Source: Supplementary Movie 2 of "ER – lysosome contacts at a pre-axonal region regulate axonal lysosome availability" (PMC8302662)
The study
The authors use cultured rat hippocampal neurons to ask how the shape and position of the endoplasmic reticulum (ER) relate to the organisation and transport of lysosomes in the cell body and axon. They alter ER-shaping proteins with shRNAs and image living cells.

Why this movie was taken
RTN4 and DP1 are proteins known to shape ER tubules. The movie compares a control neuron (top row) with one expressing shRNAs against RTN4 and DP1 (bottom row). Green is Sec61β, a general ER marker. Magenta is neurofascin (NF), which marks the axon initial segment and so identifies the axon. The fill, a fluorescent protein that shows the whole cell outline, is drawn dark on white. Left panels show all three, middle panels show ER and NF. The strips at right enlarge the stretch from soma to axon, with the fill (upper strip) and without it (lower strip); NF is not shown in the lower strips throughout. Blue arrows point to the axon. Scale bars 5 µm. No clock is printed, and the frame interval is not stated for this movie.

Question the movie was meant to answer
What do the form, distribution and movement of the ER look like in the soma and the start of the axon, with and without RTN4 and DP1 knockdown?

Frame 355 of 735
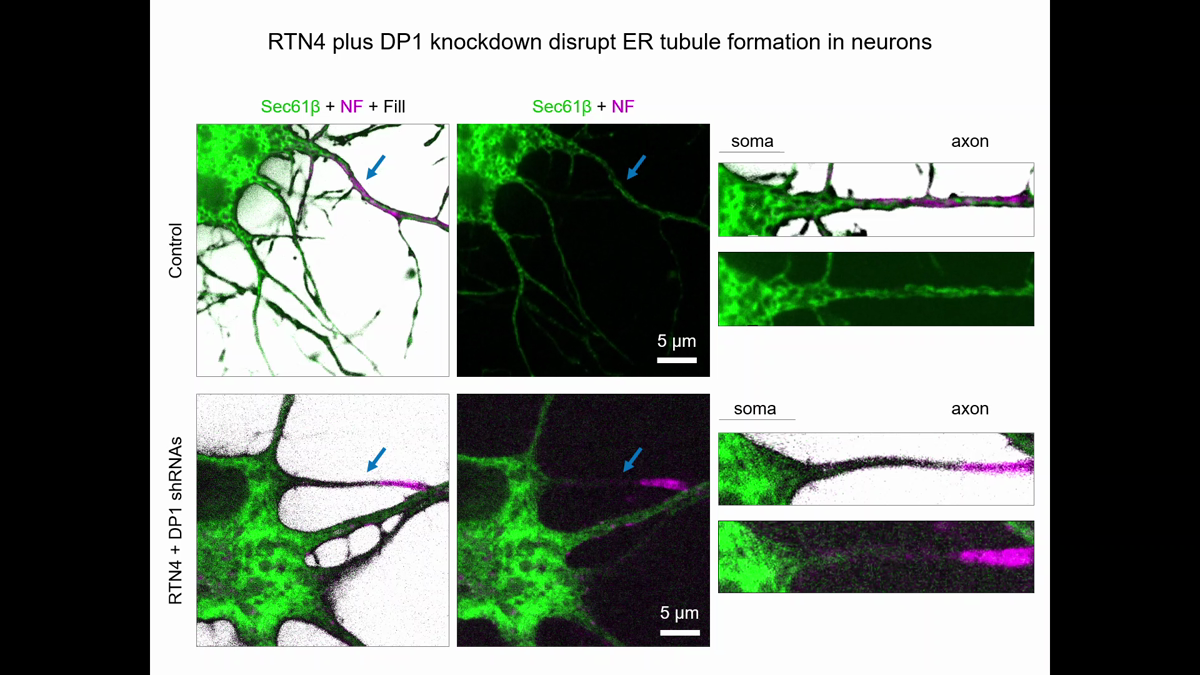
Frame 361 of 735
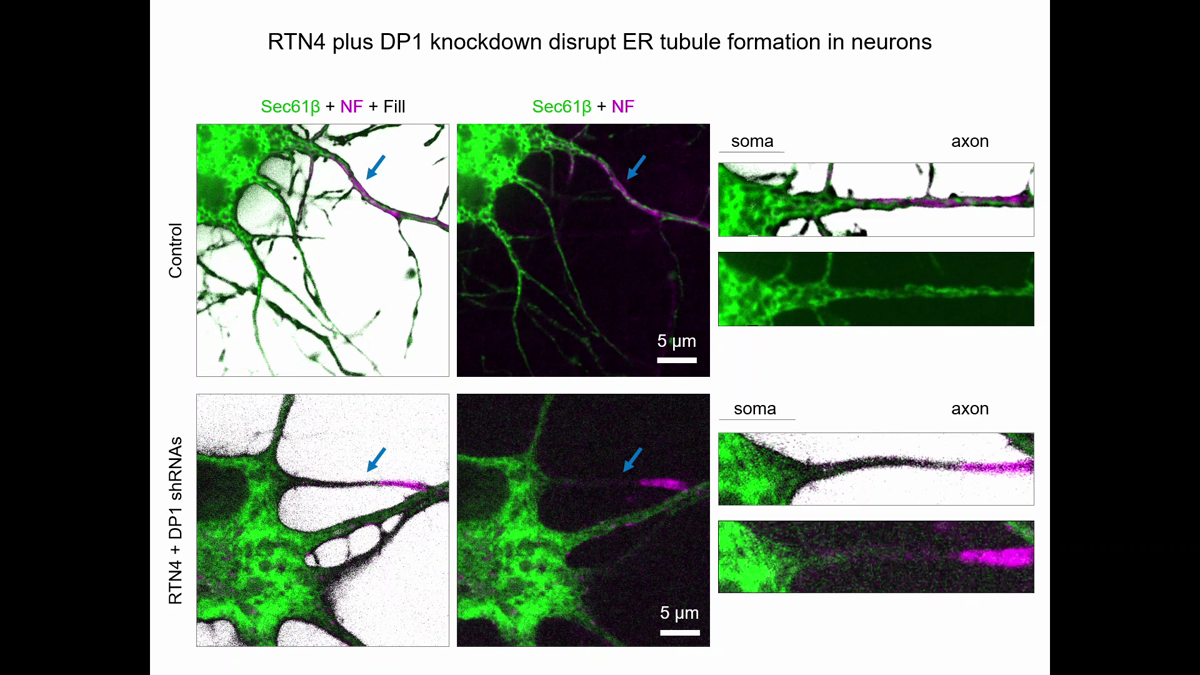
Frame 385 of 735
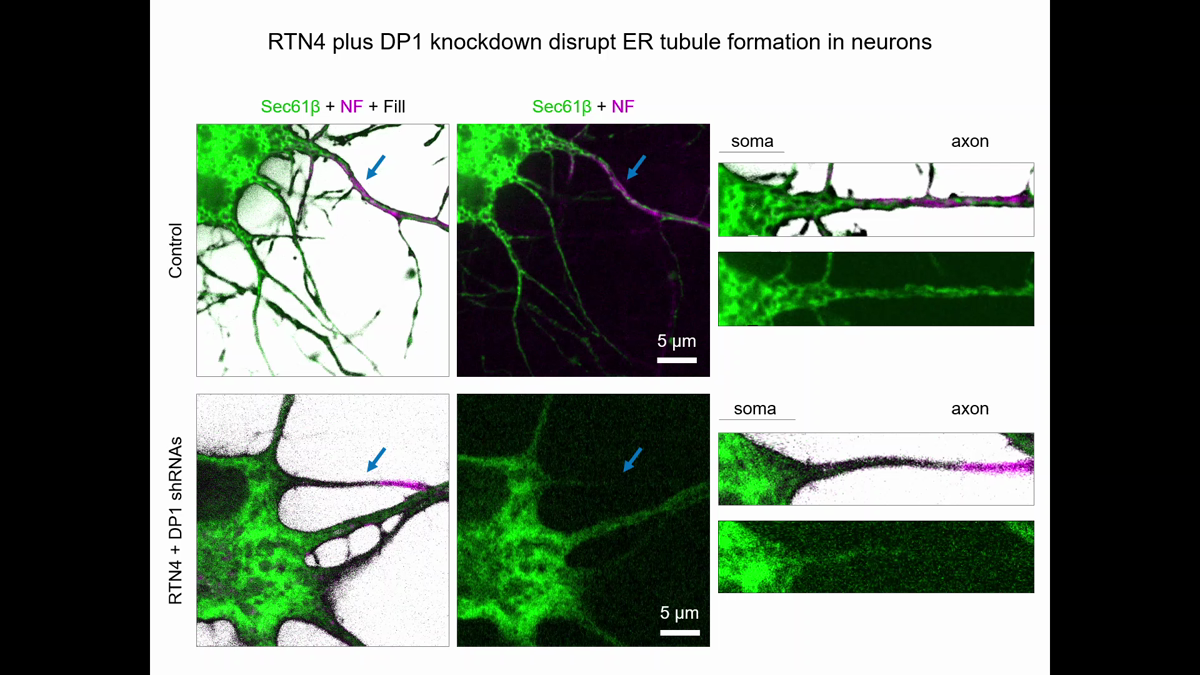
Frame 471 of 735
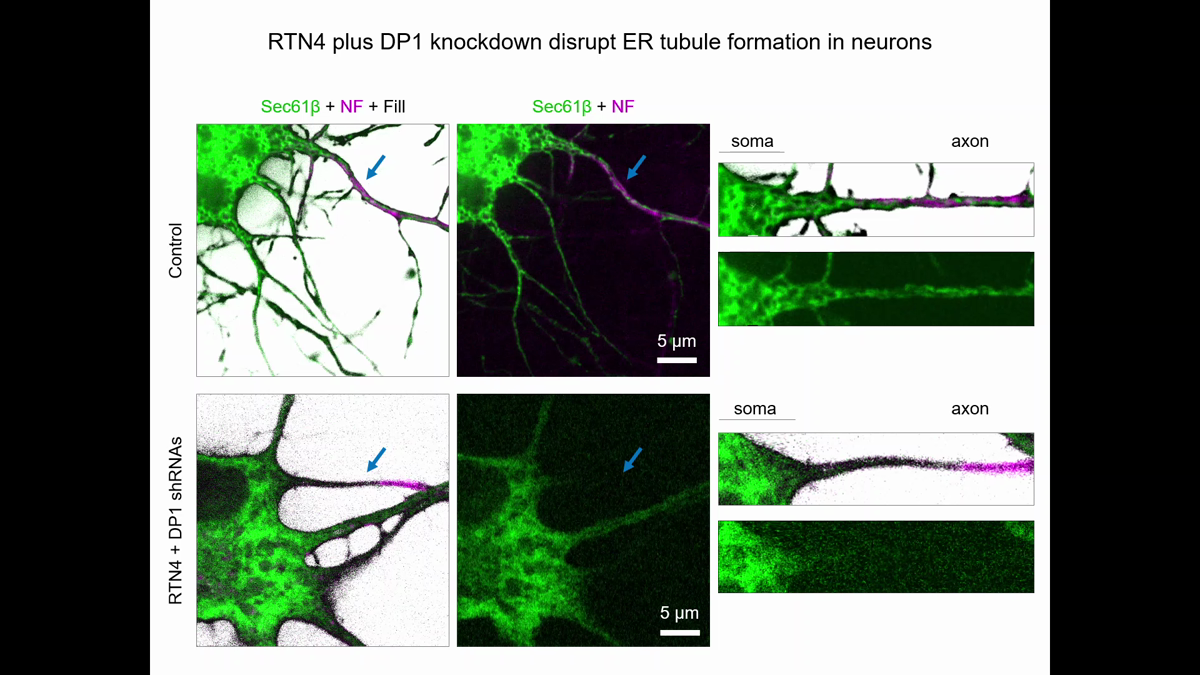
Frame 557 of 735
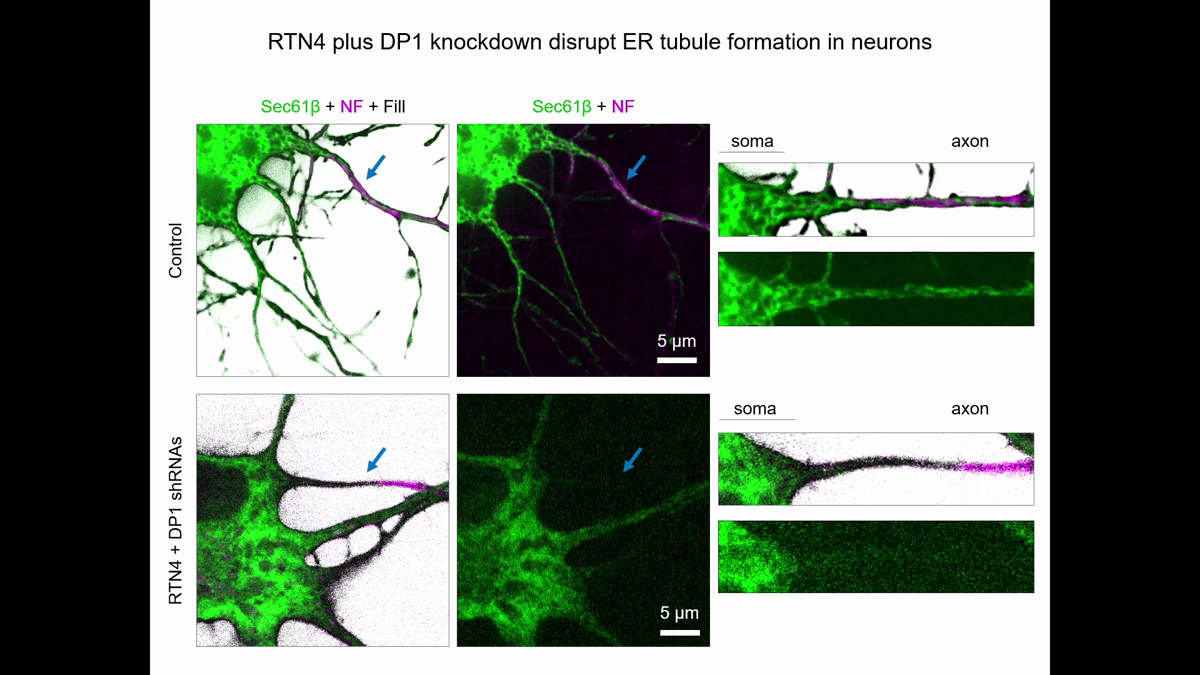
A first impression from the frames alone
The last axonal ER fades from its outer end first and does not refill, while the neighbouring dendrite keeps its signal. Seen: after frame 385 a faint Sec61β tongue runs part of the way down the axon. From about frame 415 its outer half weakens to about half, before and more than the part next to the soma, while the thick dendrite keeps most of its signal. Known: Sec61β is a membrane protein that can diffuse through continuous ER, and other work describes retraction of axonal ER after this knockdown. Inference: the movie may catch a weakly supported tubule retracting or breaking up. Alternatively, a segment that has lost continuity with the soma could fade without resupply. Drift of the thin axon out of focus could mimic both.

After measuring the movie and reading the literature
A last axonal ER strand withdraws toward the soma
In the one filmed neuron lacking two ER-tubule-shaping proteins, a faint strand of ER at the start of the axon dims from its outer end inward over about half a minute and does not refill in the remaining four minutes, while ER in a nearby thick dendrite stays.

This is one event in one knockdown axon, with one control axon beside it. The decisive tests, a live fill, a z-stack and FRAP, cannot be run: the fill shown is a still image.

The endoplasmic reticulum normally runs from the soma into the axon. In neurons depleted of RTN4 and DP1 the authors report that it is largely missing there. The question was whether this movie catches the last axonal ER leaving.

The observation holds. The knockdown recording plays in frames 385-681, about 1 s per frame by the legend. It opens with a faint Sec61β strand along the pre-axonal stretch. By frames 445-473 its outer parts are at 0.44-0.48 of their initial signal, against 0.78 next to the soma, 0.90 in the soma and 0.82-1.09 in dendrites. It does not refill.

The loss runs inward. Fitted drop times are frames 407, 413, 417, 425 and 431; a simultaneous fade gives such a slope with p=0.003, and 10 of 10 other block choices agree in sign. Just inside the fading part the strand brightens 1.26-fold (p=0.005, window chosen afterwards), as membrane gathering during withdrawal would (inference). Neither the dendrite nor a second thin strand shows such a front.

Several measurements are less tidy. The outermost blocks are out of order, and the small panel has a weak order. Total signal falls 12-16% during the retreat and then drops, so gathering accounts for only part. An exponential fits two of five segments about as well as a step. About 40-45% of the signal stays. The second thin strand dims to about 0.6, and parts of the control axon reach about 0.6, though it does not empty from its tip.

Drift and soma focus are steady, and equally dim pixels keep 0.85-0.89, so bleaching and display scaling are unlikely. I put physical withdrawal at about 60%, local defocus at 20%, break-up or bleaching of a cut-off segment at 15%.

That the knockdown caused it is untested. ER tubules also retract in wild-type worm dendrites.

The paper partly contains this: its legend speaks of impaired formation and entrance, its reply to reviewers of retraction into the soma, but no timed event or plot appears in Figs 1, 2, 7 or Supplementary Figs 1-2. The nearest paper opened shows excess ER retraction in atlastin-mutant dendrites. Farías 2019 could not be read. What remains new is one timed example of a known kind.

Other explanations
1. Local tilt or drift of the thin axon out of focus: about 20%. For: its focus cannot be checked because the fill is a still image; a second thin strand dims too. Against: soma sharpness constant, no sideways drift, wider bands recover nothing, a zone brightens inward.
2. Break-up, fission or bleaching of a segment cut off from the soma: about 15%. For: continuity untested; total signal drops abruptly at about 425; two of five segments fit an exponential about as well as a step. Against: the three other segments clearly prefer a step, loss is ordered, and the soma loses only 6-10% over that period.
3. Noise, codec or display scaling: about 5%. Against: key frames at 513 and 641, not at 407-431; background flat and not clipped; equally dim pixels fade less.
Not exclusive of these: a general weakness of thin processes rather than the axon (second thin strand to about 0.6), though without an inward front.

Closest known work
Nearest opened: PMC6362286, time-lapse kymographs of ER tubule growth and retraction in C. elegans dendrites; atlastin loss raises retraction frequency, and wild type also retracts. Same kind of event; different gene, animal and compartment.
PMC5576921 (opened): fly axons lacking reticulon and REEP proteins have ER gaps that block FRAP recovery; 7 of 8 gaps stable over 200 s. Same protein families; no tip-first withdrawal in the passages read.
PMC11338522 (opened): same lab and knockdown; axonal ER is 'retracted and inter-converted to ER sheets', citing earlier work; no timed event in the passages read.
PMC8302662 (source, opened): states ER retraction into the soma as an outcome.
PMC10072275: search entry only.
Farías et al. 2019 (Neuron) was not found in the open search and not read; it may hold such an event.
Left as new: one timed, outer-end-first withdrawal of a proximal axonal ER strand in an RTN4+DP1 knockdown neuron.

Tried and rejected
Live fill normalisation: impossible, still image. Uniform bleaching: rejected. Sideways drift: rejected. Simultaneous fade: rejected in the strip (p=0.003), weaker in the small panel. Conserved total signal during the retreat, claimed in my first version as 'nearly held': withdrawn, it falls 12-16%. Smooth exponential decay: disfavoured in 3 of 5 segments, undecided in 2. Exact scale by template matching: not decisive. The '385-557' range is too long: the front runs about 405-431, with slower decline next to the soma afterwards.

